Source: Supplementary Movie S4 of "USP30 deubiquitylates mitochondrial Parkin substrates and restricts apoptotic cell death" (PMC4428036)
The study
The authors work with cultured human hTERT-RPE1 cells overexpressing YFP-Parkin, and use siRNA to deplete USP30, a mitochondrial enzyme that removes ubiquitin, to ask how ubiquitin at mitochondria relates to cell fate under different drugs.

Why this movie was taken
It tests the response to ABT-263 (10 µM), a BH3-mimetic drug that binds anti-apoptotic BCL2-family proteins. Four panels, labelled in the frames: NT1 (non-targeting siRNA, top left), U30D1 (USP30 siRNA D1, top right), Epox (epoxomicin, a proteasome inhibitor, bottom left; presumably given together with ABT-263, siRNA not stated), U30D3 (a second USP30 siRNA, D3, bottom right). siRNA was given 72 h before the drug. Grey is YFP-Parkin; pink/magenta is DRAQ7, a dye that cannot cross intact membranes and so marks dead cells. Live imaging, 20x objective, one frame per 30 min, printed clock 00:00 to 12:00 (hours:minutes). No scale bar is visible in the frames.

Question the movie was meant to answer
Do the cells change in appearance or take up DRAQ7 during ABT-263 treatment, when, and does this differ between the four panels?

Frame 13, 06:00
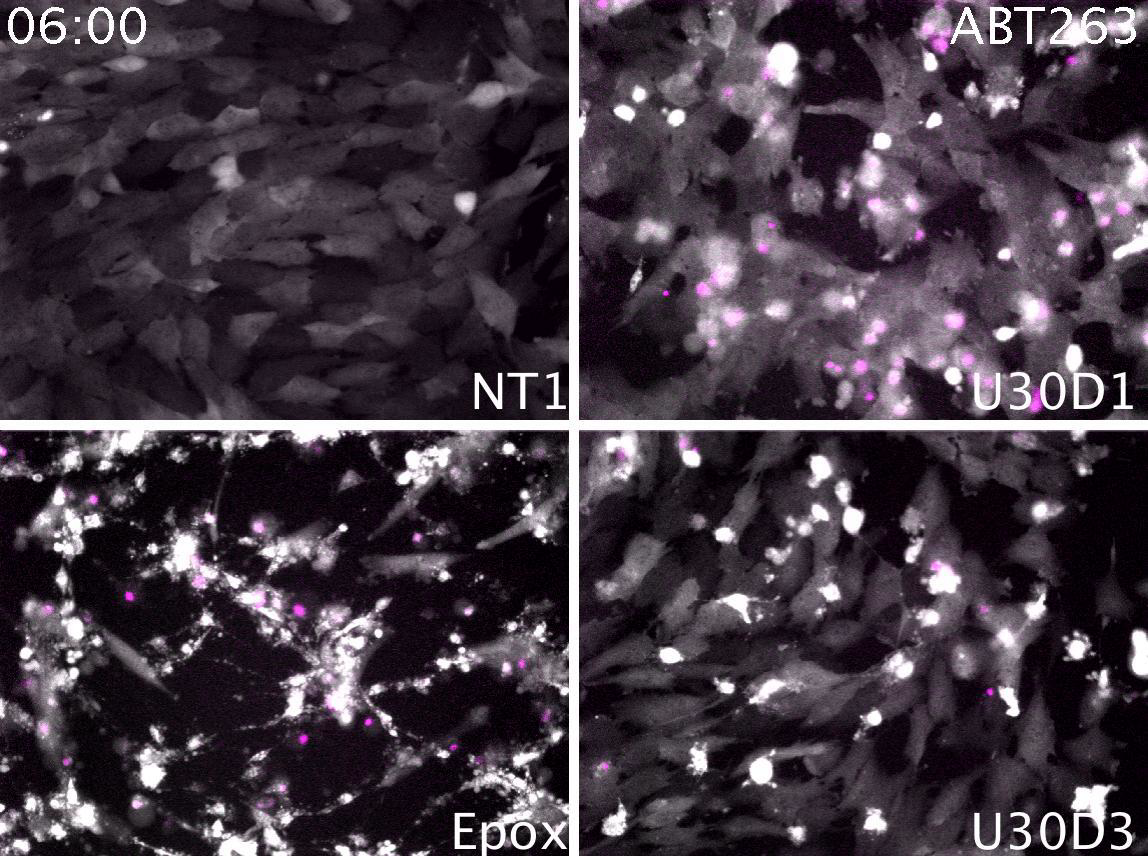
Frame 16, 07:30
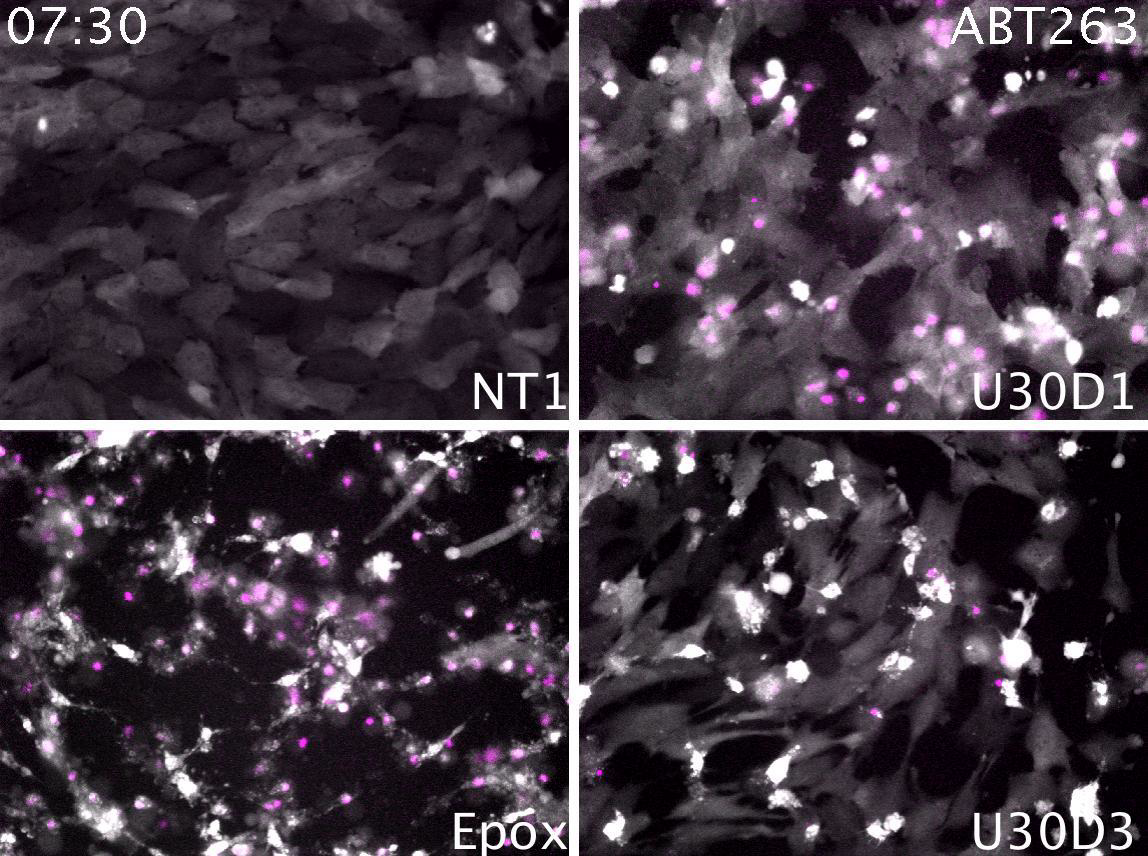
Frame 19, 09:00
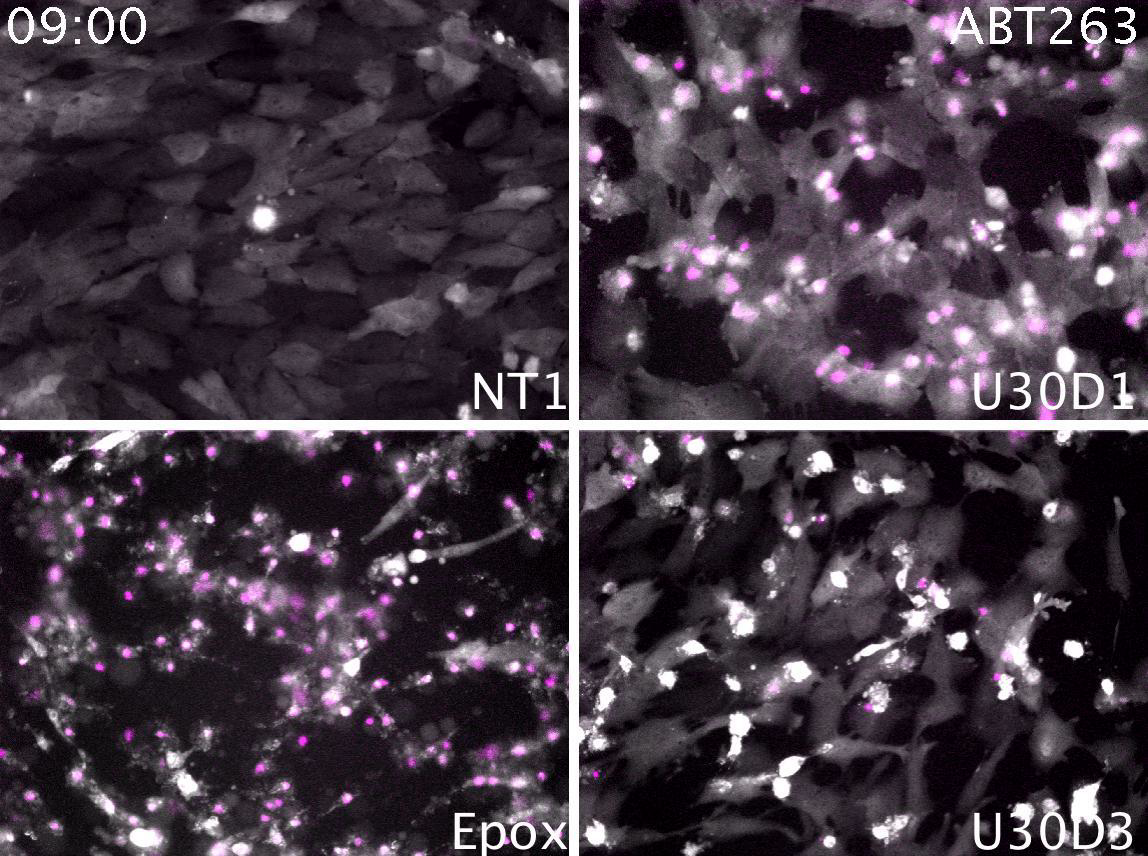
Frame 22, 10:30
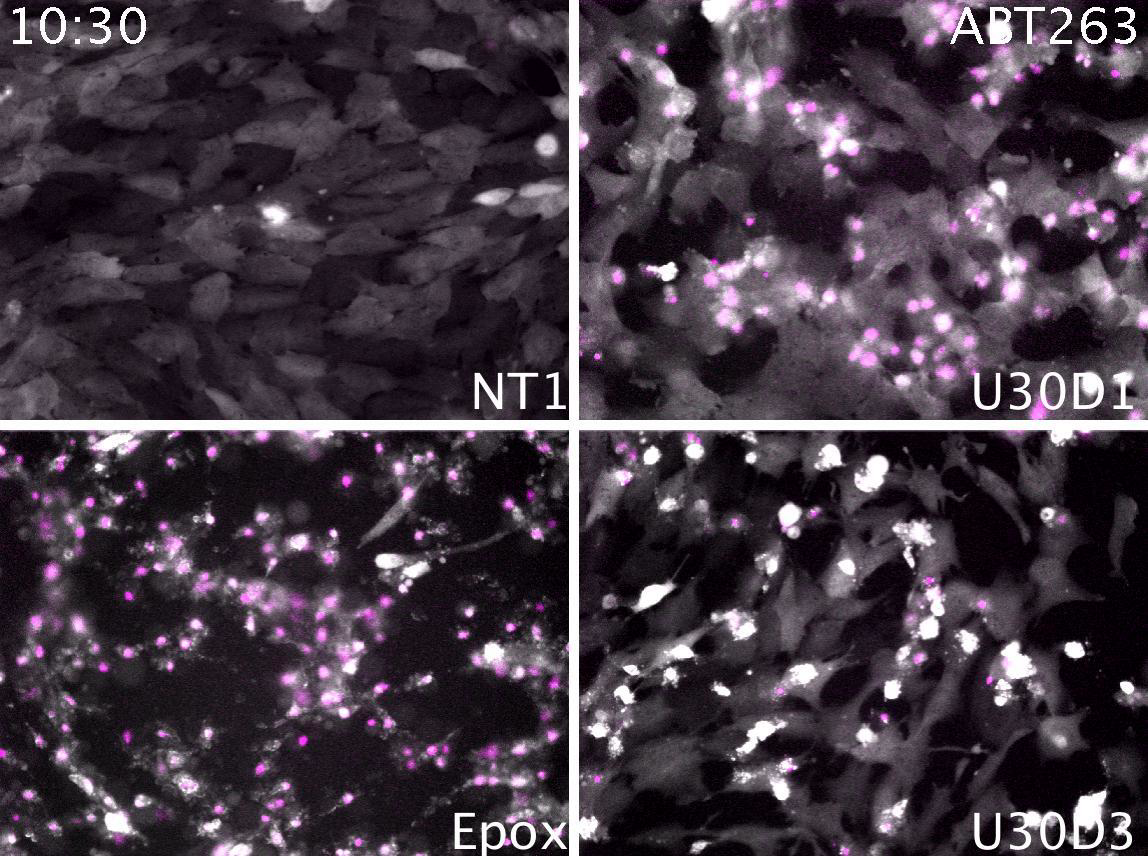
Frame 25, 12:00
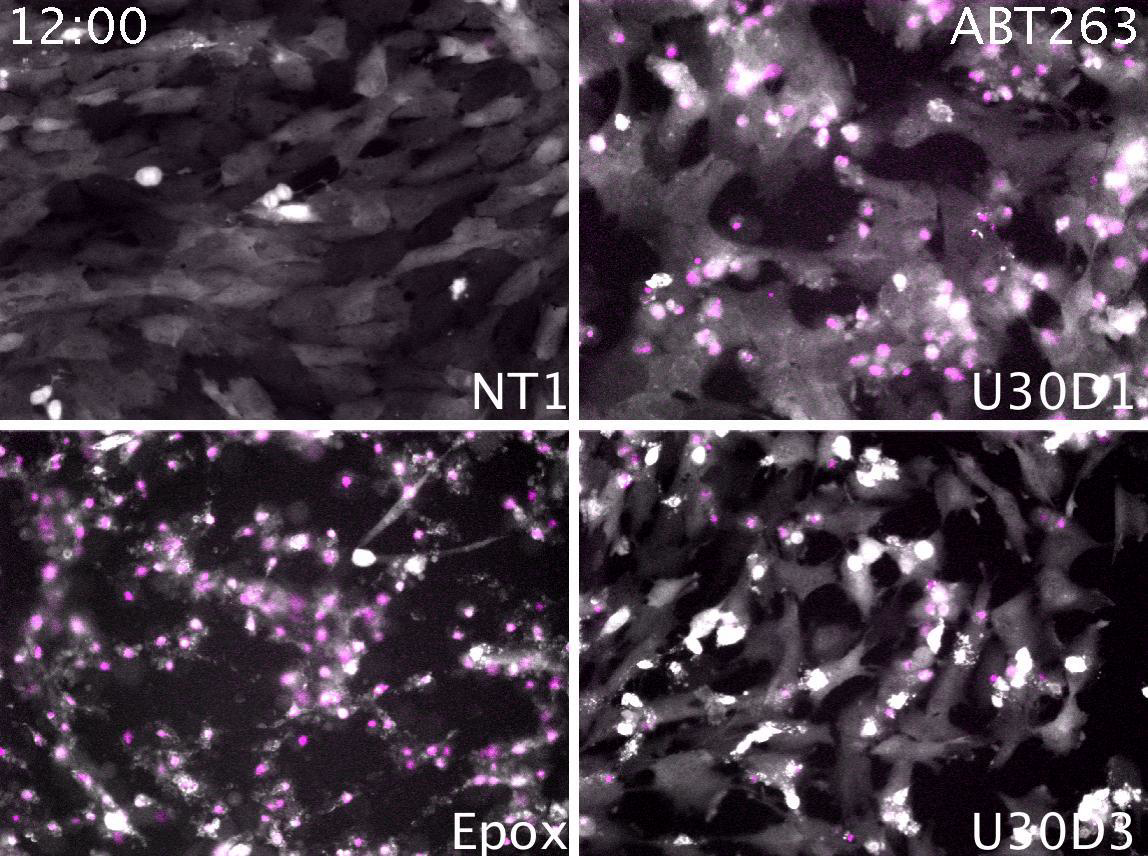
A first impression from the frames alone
A blebbing, compacted control cell later occupies the site of a bright elongated shape: possible recovery from early apoptosis, or a corpse engulfed or smeared by neighbours. Frames: the cell blebs at 08:00 and is compact with small satellite fragments at 08:30-09:30. It then becomes irregular at 10:30, has a broader halo at 11:00, and is an elongated bright body aligned with its neighbours at 11:30; a small bright body sits beside it at 12:00. No clear DRAQ7 appears in about 4 h. The notes call it a corpse, but a corpse would be expected to stay round, rupture or be expelled. Known: cells can recover after partial apoptotic commitment (anastasis), and epithelial cells can engulf dying neighbours. Inference: either would be of interest in a control population that mostly resists ABT-263. A new bright cell moving in, or blebbing during a difficult mitosis, remains possible.

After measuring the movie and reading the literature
Dead-looking control cell probably overlapped by living neighbours
One control cell that shrinks and looks dead after drug treatment is not shown to come back to life: the stretched shape seen later includes a separate neighbouring cell that was already beside it, and a newly rounded pair of bodies, perhaps a fresh cell division, lies there in the last frame.

The tests that would settle this case, namely nuclear, membrane and caspase markers or frames closer than 30 min, cannot be run on this file. One shape-based test I hoped would prove a division did not: the dark central bar occurs in 1 of 2 bodies of the final pair, and 24% of 49 compact bodies in U30D3 show it too.

The finding concerns one control cell. Its first half is real. The cell is not distinguishable at 07:30, is fragmenting at 08:00, and from 08:30 to 10:00 is a compact bright body about 27 px across with shed fragments. It shows no DRAQ7. That says little: in U30D3, of bright bodies that stayed in place for 4 h, 11 of 15, 8 of 15 and 10 of 19 had none beside them, and saturated YFP hides magenta. Under CCCP the paper's own annexin V data put DRAQ7 late.

The second half is not shown to be the same cell changing shape. At 09:30-10:00 a separate spindle-shaped neighbour lies just below. At 10:30 it brightens and touches the body, and the later tapered outline continues its flank and tip. The bright core keeps a similar area (176-277 px, frames 19-24), although it elongates by 11:30, which goes against a wholly passive corpse. Summed YFP rises from 119k to 214k between frames 19 and 25, supportive only, because of clipping and neighbours.

At 12:00 there is a pair of round bodies and a bright spindle. A hole crossed by a thin fibre has opened beside the pair, as if a spread cell had just rounded up. Another NT1 cell goes from spread to a pair in one step, so a division is plausible.

My reading, about 65%, is an apoptotic-looking cell overlapped by living neighbours, one of which probably divided. Death, its cause, the mother cell and the identity of the spindle are untested. Engulfment or squeezing (17%) would be ordinary, as RPE1 cells take up apoptotic bodies. A long blebbing mitosis (8%) is disfavoured by fragmentation and shrinkage, corpse breakage (5%) by the gap and added YFP, and recovery (4%) by the neighbour seen beforehand; the reviewed in vitro recoveries follow drug removal.

Fig 4A prints this field at 12 h without comment, and the passages read do not discuss single-cell fates. In U30D3 one compact body sits against a grey cell for 6 h. No respreading was noticed in three other movies viewed by eye. Nothing new is established.

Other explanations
Engulfment or squeezing of the body by the neighbour, about 17%. For: a grey halo surrounds the core at f23-24, the core elongates, satellites lie over neighbours; RPE1 cells take up apoptotic bodies. Against or missing: nothing separates inside from on top; a nearly whole bright body remains.
The round body was a living cell in a long, blebbing mitosis that divided at f25, about 8%. For: size close to other round NT1 cells (476-597 px against 531 and 496 px); a pair at the end. Against: fragmentation at f17, shrinkage f19-21, softer edges (20-25 against 33-40).
Recovery from early apoptosis, about 4%. For: blebbing without DRAQ7, later an elongated outline. Against: the outline matches a neighbour present beforehand; satellites stay separate; ABT-263 is still present, whereas the reviewed in vitro examples follow removal of the stimulus.
The f25 pair is the corpse breaking in two, about 5%. For: similar brightness; bar in only 1 of 2 bodies and found in U30D3 bodies too. Against: gap and fibre, added YFP.
Display artefact, <1%: no duplicated or spliced frames at 17-25.

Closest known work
PMC10356898 (passages opened), nearest: RPE1 cells form phagocytic cups of about 2-5 um around apoptotic particles and clear them. Same: same cell line, dead material on living cells. Differs: small particles and markers there; here one nearly whole body with no proof of uptake.
PMC6170572 (passages opened), review of anastasis: blebbed, shrunken cells recover after the stimulus is washed out. Same: blebbing and compaction. Differs: drug remains, no caspase reporter, recovery not shown.
PMC5655817 and PMC5712531 (not opened; search openings only): anastasis Q&A; engulfment by epithelial cells and fibroblasts known for half a century.
PMC4428036 (opened): source paper; event not discussed.
Left as new: nothing that the pixels establish.

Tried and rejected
Dark central bar as proof of division: tested and rejected as specific (1 of 2 bodies; 0 of 4 in two other pairs; 24% of 49 U30D3 bodies). DRAQ7 absence as evidence of survival: rejected. Summed YFP as a cell count: support only (clipping, neighbours, fluctuation). Assigning a mother to the f25 pair: not resolvable. Threshold segmentation failed on the reference pairs at f2 and f12; those were compared by enlarged images and the bar measure. Frames 2 and 3 are unusually alike in all panels (correlation 0.90-0.94), which does not affect the event.

